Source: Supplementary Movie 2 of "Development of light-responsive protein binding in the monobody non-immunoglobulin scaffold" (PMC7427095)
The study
The authors insert AsLOV2, a plant domain that changes shape in blue light, into a monobody (a small synthetic binding protein, HA4) that binds the SH2 domain of human Abl kinase. They call the chimera OptoMB and test its binding to SH2 in vitro and in cells.

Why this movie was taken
It is part of the in vitro tests with purified proteins; there are no cells. Ni-NTA agarose beads coated with His-tagged protein sit in 2 µM YFP-SH2 and were equilibrated in the dark before filming. Left panel: OptoMB-coated bead. Right panel: control-coated bead; the paper's text and the movie title say OptoMB C450V (a mutation known to block the AsLOV2 shape change), but the movie legend also says HA4 monobody, so which control is unsure. Grey signal is YFP fluorescence (YFP-SH2), confocal, 20x objective. The blue box means the 450 nm light is on. The clock is hh:mm; the stated interval is 2 min, though the file has more frames than that implies. Scale bar 50 µm according to the movie legend.

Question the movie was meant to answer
How does YFP-SH2 signal at the surface of each bead behave over time under blue light?

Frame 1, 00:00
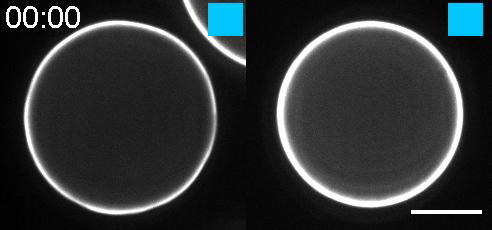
Purified OptoMB, held on agarose by its His tag, is presenting its SH2-binding face to a bath of YFP-SH2, and the prey has collected on it: a bright shell surrounds the bead while the surrounding solution stays dark. The shell reflects a balance between capture from the 2 µM pool and release back into it, so a change in OptoMB's affinity should shift how much YFP-SH2 stays there.

In AsLOV2, blue light excites the bound flavin, which bonds to cysteine 450, and the C-terminal Jα helix undocks; in the dark this reverses, typically within minutes. The experiment asks whether that motion reaches the monobody's binding surface. The control should not respond, either because C450V cannot form the bond or because HA4 has no LOV domain.

At 00:00 the light is already on, but both beads still hold YFP-SH2, so this is close to the dark-equilibrated state. The signal is concentrated at the rim, probably because binding sites in the outer agarose capture most of the prey. The control's shell is thicker and brighter, which could mean denser coating, tighter binding or slight early release from OptoMB. Because the rims look near saturation, each bead is best compared with itself over time.

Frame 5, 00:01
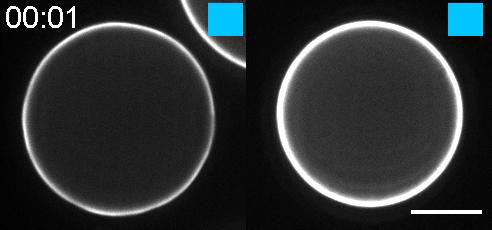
OptoMB starts to lose YFP-SH2 within the first minute of light. Its shell holds steady for about 40 seconds, then drops abruptly all round and keeps falling; by 00:01 its signal above the solution is down by about a sixth, at least, because parts of the rim began saturated. The control's shell stays bright. That fits lit OptoMB holding SH2 more weakly, so that release outpaces capture and the bead moves toward a lower occupancy.

In isolated AsLOV2, the flavin-cysteine bond forms in microseconds and Jα unfolds within about a millisecond (PMC11324726). The loss that continues after the first drop is therefore probably set by SH2 unbinding, slowed by recapture on densely packed neighbouring sites and by diffusion out of the agarose. The solution beside the OptoMB bead brightens very slightly, while that beside the control does not, as expected if released prey passes through it before dilution.

The control's interior dims by about 4% at the same moment as OptoMB's drop, so a shared change, perhaps the light actually coming on, contributes a little to the step. The control's saturated rim could hide a small loss of its own. Recovery in the dark would separate reversible release from bleaching.

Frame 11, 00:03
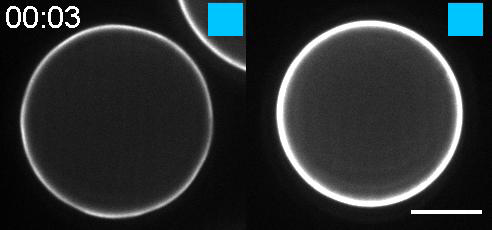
OptoMB keeps giving up YFP-SH2 under continuous light. Its shell dims further all the way round, gradually and with no sudden step, while the control's shell stays bright and equally thick. The neighbouring bead, presumably also OptoMB-coated, seems to fade slightly too, though its rim is too bright to judge well. The loss therefore still looks like net unbinding toward a lower occupancy.

A clear shell remains, so many sites are still occupied. Probably the bead has not yet reached its new balance, and with 2 µM prey outside and densely packed OptoMB, even weakened sites would recapture some SH2. Some OptoMB may also be in the dark state at any moment, because light-driven bond formation competes with thermal reversal.

The bead drifts slightly, but dimming around the whole circumference without obvious rim blurring makes defocus a less likely sole cause. Bleaching remains open: the control's saturated rim could hide a modest loss.

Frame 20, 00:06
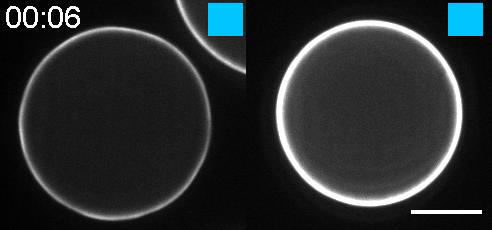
OptoMB keeps losing YFP-SH2 under continued light. Over these three minutes its shell loses about 16% of its signal above the solution, smoothly and around the whole circumference, though it remains distinct. The neighbouring bead, presumably OptoMB-coated too, loses about the same fraction now that its rim is no longer saturated, so the loss is probably not peculiar to one bead.

The loss still runs at about 5 to 6% per minute with no plateau, so OptoMB is well short of a lit-state balance: release still clearly exceeds capture. SH2 released deeper in the agarose can rebind on its way out, which would stretch the loss over minutes although the LOV switch itself is fast.

The control keeps a bright, continuous shell. Its saturated band narrows very slightly and its interior dims by only 1 to 2%, so bleaching or loss of bait at that rate would explain little of what OptoMB loses. The OptoMB rim keeps the same thickness as the bead drifts, so defocus is not what dims it.

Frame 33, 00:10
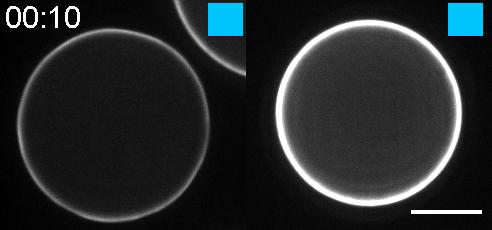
OptoMB goes on shedding YFP-SH2 at a substantial rate. Its shell loses about a fifth of its signal above the solution in these four minutes, evenly and with no rebound, and the neighbouring bead, presumably also OptoMB-coated, loses the same fraction. OptoMB now carries at most about half of what it showed at 00:00, and the loss is not levelling off, so release still outpaces recapture from the bath. The shell that remains probably combines prey that has yet to leave with weak binding by lit OptoMB and tighter binding by molecules that are briefly back in the dark state or never switched.

The OptoMB bead's interior dims by a similar fraction, which fits depletion below the surface, although part of that signal is probably glow from the shell above and below the focal plane.

The control's shell stays bright. Its interior, which is below saturation and so a better gauge of bleaching, dims by only 2 to 3%, so bleaching at that rate would account for only a small part of OptoMB's loss. The OptoMB rim stays equally sharp despite drift, so defocus is a minor contributor.

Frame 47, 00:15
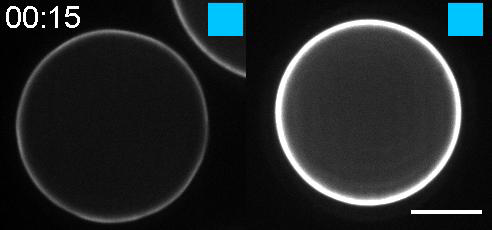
OptoMB is still losing YFP-SH2 after fifteen minutes of light. Its shell loses another fifth or so of its signal between 00:10 and 00:15, gradually and evenly around the bead, and the neighbouring bead, presumably also OptoMB-coated, fades by the same fraction. OptoMB now shows at most about 40% of its starting signal above the solution, and no plateau is visible.

A loss lasting this long is far slower than the LOV switch. It probably reflects YFP-SH2 working its way out of the agarose through repeated rebinding, perhaps with some more tightly held molecules leaving last. The OptoMB bead's interior dims by about a fifth as well, in step with the shell, consistent with depletion below the surface or with less glow from the rest of the shell.

The control keeps a bright, continuous shell; its saturated band narrows marginally and its interior dims by about 3%. Bleaching, or His-tagged protein slowly leaving the Ni-NTA, could therefore add a few percent to OptoMB's decline. A loss several times larger points to something particular to the OptoMB beads, most simply light-weakened binding.

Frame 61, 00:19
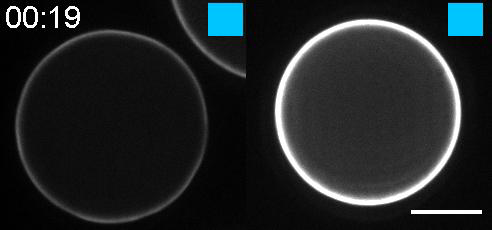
OptoMB continues to lose YFP-SH2 over these four minutes. Its shell gives up nearly another fifth of its signal above the solution, evenly and with no recovery under continued light, and the neighbouring bead, presumably OptoMB-coated too, loses a similar fraction. The absolute drop per minute is shrinking as the shell empties, but release still exceeds recapture, as expected for a roughly exponential approach to a lower occupancy that has not yet been reached.

The thin shell that remains is well above the surrounding solution, so OptoMB still concentrates some prey. Light has probably weakened its grip on SH2 rather than abolished it, and with many sites packed into the outer agarose, even weak binding would hold a visible layer. A fraction of OptoMB that is inactive as a switch would look the same, as would prey that is still on its way out.

The control's shell stays bright and its interior dims by 2 to 3%, so bleaching or loss of protein from the Ni-NTA over this interval is small beside OptoMB's decline. A dark period would test whether the emptied sites can refill.

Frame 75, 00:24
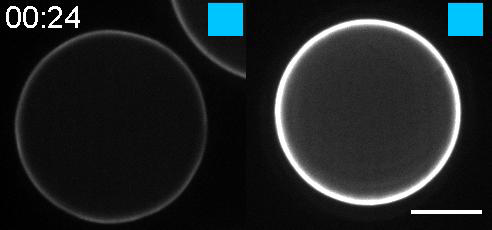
OptoMB still releases YFP-SH2, but more slowly. Between 00:19 and 00:24 its faint shell loses about 15% of its remaining signal above the solution, with no refilling while the light stays on, and the neighbouring bead, presumably OptoMB-coated too, loses a similar fraction. OptoMB now shows at most about a quarter of its starting signal. The loss has slowed from about 5% per minute earlier to a little over 3%, so recapture is catching up with release, though the two do not yet cancel.

The absence of refilling suggests that the lit state is being maintained: OptoMB that thermally reverts is probably re-excited before it can rebuild the shell. In AsLOV2 that reversion takes about a minute (PMC3867380), so without re-excitation there would have been ample time for it.

The control keeps its bright shell, and its interior dims by only about 2%. Bleaching on that scale is several times too small to explain what OptoMB loses here, so even this later interval favours weakened binding.

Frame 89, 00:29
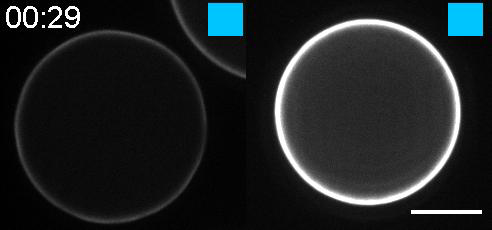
OptoMB's loss keeps slowing from 00:24 to 00:29 but does not stop. Its thin shell of YFP-SH2 gives up about another eighth of its signal above the solution, close to 3% per minute, and does not refill while the light stays on. Release therefore still slightly exceeds recapture. Individual SH2 molecules are probably also exchanging with the bath, which this movie cannot show directly.

The neighbouring bead, presumably OptoMB-coated too, fades by the same fraction but keeps a shell about a third brighter than the main bead's. If both carry the same protein in the same bath and light, matching fractional losses at different brightness suggest that coating density or the plane of section sets how bright each shell is, so the residual brightness alone is a poor measure of how weak lit binding is.

The control keeps its bright shell, and its interior dims by only about 1%, so bleaching over these minutes is small. The reversibility of OptoMB's loss remains untested while the light is on.

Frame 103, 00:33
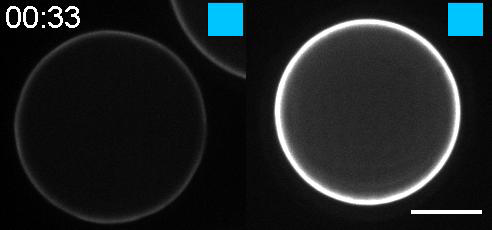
OptoMB sheds about another tenth of its remaining YFP-SH2 signal between 00:29 and 00:33. Its thin shell ends fainter all the way round, the neighbouring bead (presumably OptoMB-coated too) fades by the same fraction, and neither refills while the light stays on. Each minute now removes only 2 to 3% of what is left, so release and recapture are drawing together without having met.

Prey leaving deep or tightly held sites last could explain this slow tail. Slow bleaching, or OptoMB gradually coming off the Ni-NTA, could contribute too. The control's shell stays bright while its interior dims by 1 to 2%, so losses of that kind, if they act equally on both beads, would make up a modest but no longer negligible share of OptoMB's late decline.

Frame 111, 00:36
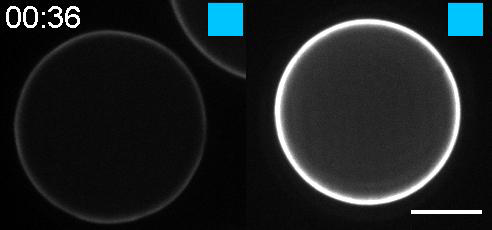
OptoMB loses a little more YFP-SH2 from 00:33 to 00:36, with the light still on. Its thin shell gives up about 6% of its signal above the solution, about 2% per minute, and the neighbouring bead, presumably also OptoMB-coated, fades equally. OptoMB now shows at most about a fifth of its starting signal. Release and recapture are closer to balance than at any earlier time, but the movie ends before a plateau: the course so far extrapolates to a shell somewhat fainter than this one, though not to zero.

The persistence of this faint layer around the whole bead fits weakened but not abolished binding, although a fraction of OptoMB that cannot switch would look the same. The control keeps its bright shell, and its interior dims by about 1%, so bleaching or loss of protein from the Ni-NTA could be a noticeable part of so small a change. Whether the emptied OptoMB sites can bind SH2 again is not tested in this movie.

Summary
OptoMB held on agarose captures YFP-SH2 from the bath, so each shell reports the balance between binding and release. In isolated AsLOV2, blue light drives a flavin-cysteine bond and undocks Jα; here that motion probably disturbs the monobody's SH2-binding face. OptoMB's bright shell held for about 40 seconds, dropped abruptly just before 00:01, then dimmed smoothly all round. Measured above the solution, it stood at about 60% of its starting signal at 00:06, 36% at 00:15, 22% at 00:29 and 18% at 00:36; these are upper limits, because parts of the rim began saturated. The loss ran at about 5% per minute until 00:19 and slowed to about 2% per minute by 00:36, so the bead approached a lower occupancy without reaching a plateau. The neighbouring bead, presumably OptoMB-coated, lost matching fractions once its rim left saturation. The control kept a bright shell, but its saturated band narrowed and its interior dimmed by about a fifth, including about 4% in a step that coincided with OptoMB's drop. The light marker stays on throughout.

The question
Under blue light, YFP-SH2 signal at the OptoMB surface falls by at least four fifths, with a half-time of about 11 minutes after the first drop, and is still falling slowly at the end, while the control keeps a bright shell. The movie therefore answers the descriptive question in direction and timing. It answers less exactly how much of the loss is specific to OptoMB: the control rim is saturated, so only its interior, down by about a fifth, indicates the shared loss. That is far less than OptoMB loses. The cause, light-weakened binding, is strongly supported but inferred. Reversibility is not tested here, but in the companion movie of two OptoMB beads the lit bead's shell fell to about an eighth and recovered to about 60% of its start within 25 minutes of darkness, which argues against bleaching as the main cause. The control's uncertain identity (C450V or HA4) limits assigning the effect to the cysteine bond.

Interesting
First, OptoMB empties over many minutes, although Jα unfolds within about a millisecond in isolated AsLOV2 (PMC11324726). Rebinding among dense sites and slow diffusion out of the agarose probably set the pace. With light-switchable nanobodies on similar beads, target binding took about 10 seconds at sparse coating but about an hour at full coating (PMC7426870), so density can matter this much. I am confident of the slowness, less of its cause here. Varying coating density, or adding excess unlabelled SH2 to block recapture, would test this.

Second, a faint shell persists at 00:36, and the course extrapolates to a non-zero level, roughly a seventh of the start. Lit OptoMB may still bind weakly, or some molecules may not switch; I am confident the shell exists, not which explanation holds. Longer illumination, titrating YFP-SH2 and light intensity, and bleaching a patch of rim to measure exchange could separate these.

Third, the control's interior and band also lose signal, partly in a step shared with OptoMB near 00:01. The step may mark the light actually coming on or a change in imaging; the slow remainder could be bleaching, leaching from Ni-NTA, or leftover light sensitivity. I am confident of the loss and unsure of its origin. Unsaturated imaging, a bead with directly attached YFP, and the control filmed with sparse exposure and no blue light would tell.

